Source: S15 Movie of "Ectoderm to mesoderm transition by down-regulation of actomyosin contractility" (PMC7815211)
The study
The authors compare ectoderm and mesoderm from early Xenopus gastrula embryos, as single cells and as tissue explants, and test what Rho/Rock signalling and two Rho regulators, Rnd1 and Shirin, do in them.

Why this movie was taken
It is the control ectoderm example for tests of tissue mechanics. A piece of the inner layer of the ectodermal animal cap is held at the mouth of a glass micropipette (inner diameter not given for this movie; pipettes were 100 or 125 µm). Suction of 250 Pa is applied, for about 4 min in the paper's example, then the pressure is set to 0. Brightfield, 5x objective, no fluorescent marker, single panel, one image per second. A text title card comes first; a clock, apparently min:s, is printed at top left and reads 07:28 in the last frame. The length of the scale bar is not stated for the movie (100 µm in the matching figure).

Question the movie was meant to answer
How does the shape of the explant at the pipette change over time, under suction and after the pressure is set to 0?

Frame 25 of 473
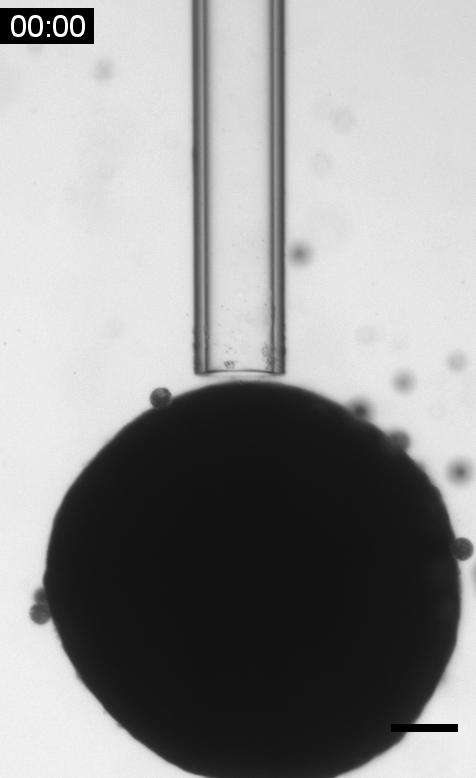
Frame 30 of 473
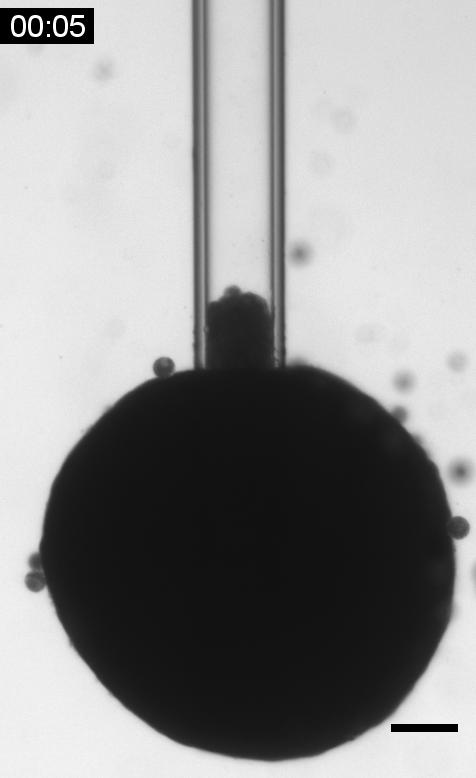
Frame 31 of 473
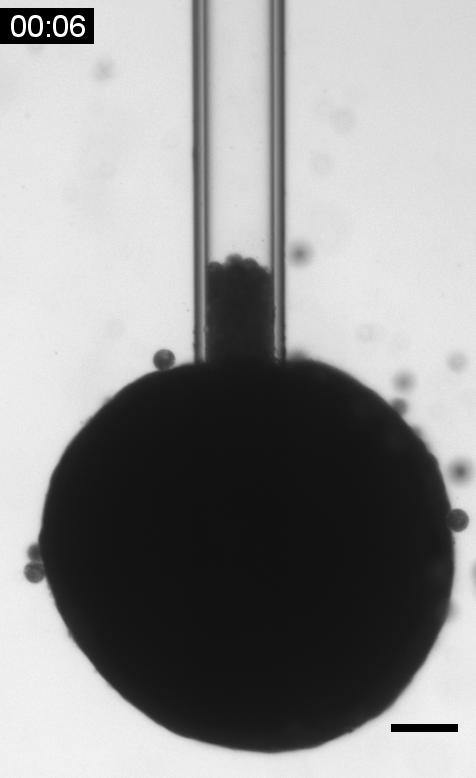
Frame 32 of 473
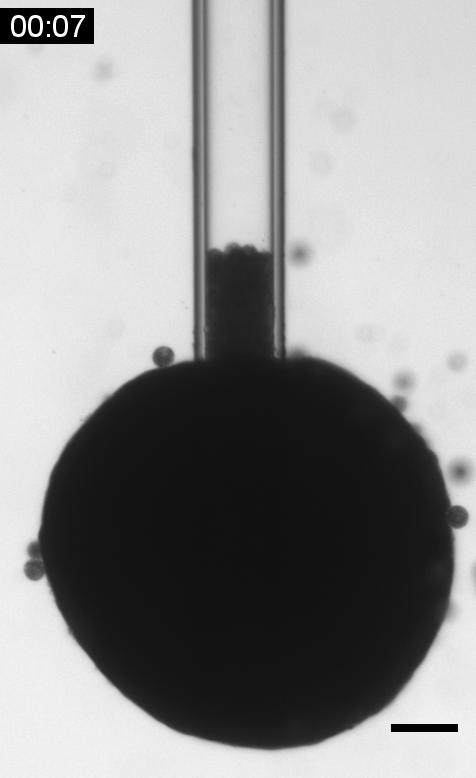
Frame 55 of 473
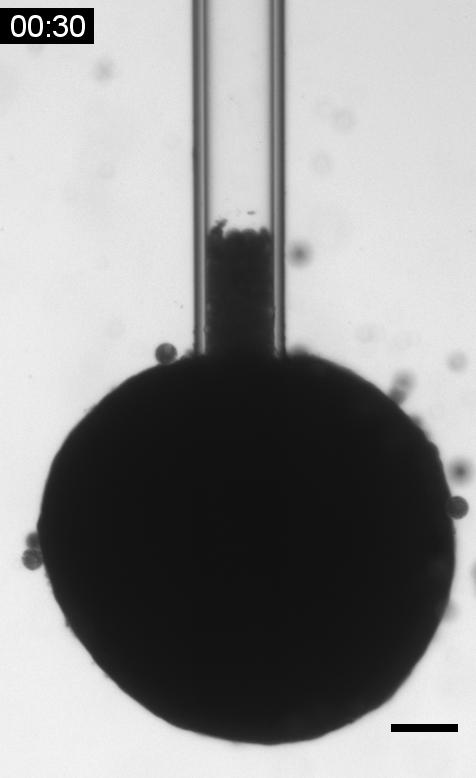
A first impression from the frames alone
Tongue front slips back under suction while the explant is drawn toward the pipette and wall gaps open. Frames: after the fast entry, the centre of the front retreats by about 0.1 bore (55 to 68). Material at the edges stays on the glass as two horns, and scalloped gaps appear along both walls. The far pole and the attached cells on both flanks move toward the pipette at the same time. The visible tongue therefore shortens at its free end and narrows while the tissue behind it rises. Knowledge: lost suction should let the tissue fall away, and passive creep should lengthen the tongue. Inference: the tongue may contract or compact while held patchily by the glass. Delayed actomyosin contraction, squeezing out of interstitial fluid, or shrinkage after peeling from the wall could each do this. Earlier work on aspirated tissue in intact Xenopus gastrulae gave no evidence of load-induced contraction, so an active response in this isolated inner layer would be notable. Unlogged pressure change or a leak past the gaps is a serious alternative.

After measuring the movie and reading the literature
Frog tissue briefly shortens while under suction
In one movie, about 20 seconds after a ball of frog embryo tissue is sucked into a glass tube, the sucked-in tip backs up about 15 µm while the rest of the ball moves toward the tube, and then the tip creeps forward again; whether the tissue actively contracts is untested.

What cannot be tested comes first: there is one control ectoderm aspiration movie, no pressure log, no aspiration movie with a Rock inhibitor, and no myosin or calcium signal. The motion is seen; its cause is inferred.

The tissue tongue enters in seconds and plateaus. About 19 s after entry its free end reverses. From frame 49 to 76 the centre of the front backs up 9.7 px, about 15 µm; 10 of 11 front columns go back. Material on the glass lags and is left as two horns. In the same seconds the far pole rises 8.5 px toward the pipette, in 9 of 10 columns, and attached cells on both flanks rise 25 and 15 px. Tip-to-pole distance falls 3.5%. The pipette and background stay within 0.5 px vertically, by a test that recovers an injected 3 px shift, and focus is stable. Wall gaps widen measurably only from about frame 62. A distant speck in the bore first stays still, then moves 4 px back, then forward: the front's motion is physical, but fluid also passes or leaves the tongue.

At suction release, tip and pole both move away from the pipette. During the event they approach each other, so a pressure change alone fits poorly. A brief contraction of tongue and pipette-side tissue is the best single reading (about 0.42). Several measurements weaken it. The same pole rises again by 7-9 px over frames 190-258 without front retreat, the mesoderm pole rises 5-15 px while its front advances, and the right flank cell does not return. Only the front reversal with simultaneous pole rise is distinctive. Fluid redistribution or delayed passive relaxation is nearly as likely.

The mesoderm movie (1 of 1) shows a pause, not a reversal. One explant of each cannot establish a tissue difference.

The source paper plots the dip in Fig 10A', in the unfitted stretch between fast and slow phases, without comment in the text found. Its stills at 20 and 240 s skip the event, and Fig 10C gives only late stills for treated tissue. The opposite motion of the pole, the horns and the gaps are not described.

The nearest paper opened, PMC3011006, shows electrically induced contraction of aspirated Xenopus gastrula tissue, on a time scale like this one, and no contraction induced by mechanical stimulation. If this is contraction, it is a known behaviour in a new setting, seen once. Repeats in control and Rock-inhibited explants with logged pressure would decide it.

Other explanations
1. Delayed passive relaxation, slip or fluid redistribution after fast entry, including fluid squeezed out of tissue (0.33). For: the bore speck stays still (49-57) or advances (66-78) while the front retreats or stalls, so fluid passes or leaves the tongue; rough tongue volume falls about 9%; mesoderm shows a pause without reversal and similar pole rise. Against: 19 s wait, then renewed lengthening; peeling should remove resistance and advance the tip (inference).
2. Leak along the wall (0.13). For: bore specks outrun the front from about frame 66 on. Against: visible gaps widen about 12 s after onset. A leak hidden in depth is not excluded.
3. Pressure fluctuation or overshoot (0.09), possibly with the slow body motion that the pole shows at other times. Against: a fall or a rise alone does not give both motions. No pressure log was found.
4. Pipette, stage or focus shift (0.03). Against: vertical registration with a positive control, and stable sharpness.

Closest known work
Nearest opened: PMC3011006 (passages). Microaspiration of intact Xenopus gastrulae, 125 µm channel, about 11 Pa; electrically induced contraction of aspirated tissue; no evidence that mechanical stimulation induces contraction; one embryo excluded because a contraction began just before loading. Same: Xenopus gastrula tissue in a suction channel, similar time scale. Differs: dorsal tissue with epithelium, whole embryo, much lower pressure, electrical trigger. Left as new: a front reversal with opposite motion of the far pole in one isolated inner-layer ectoderm explant, with no external trigger other than suction; its cause is open.
PMC7815211 (opened): source; plots the dip uncommented.
PMC10918254 (opened in part): wounding sets off calcium and F-actin waves across cells of later Xenopus embryos; different tissue and trigger.
PMC5537356 (searched for aspiration terms): no such assay in the passages found.
PMC2814847 (search result only): calcium elevation in Xenopus gastrula explants.
From memory, not found in two searches: 'shivering' of cell aggregates under controlled aspiration, possibly the nearest precedent; Joshi et al. on excitable embryonic tissue, known here only as ref 26 of PMC3011006.

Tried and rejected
Rotation: both flank markers rise. Pipette, stage or focus shift: rejected by vertical registration, with an injected 3 px shift recovered, and by sharpness. Splice: no frame jump. Pressure drop alone: disfavoured by the release. Visible gap as initiator: disfavoured by order. Pole rise as a mark of contraction: dropped, since it also occurs without front retreat in ectoderm (190-258) and mesoderm (60-100). Fully reversible deformation: dropped, the right flank cell does not return. Body volume: the axisymmetric estimate drifts 4.5% and is unusable. The dark speck at y about 207 may be stuck to glass, so a distant one was used. Block matching in the dark tongue is coarse.

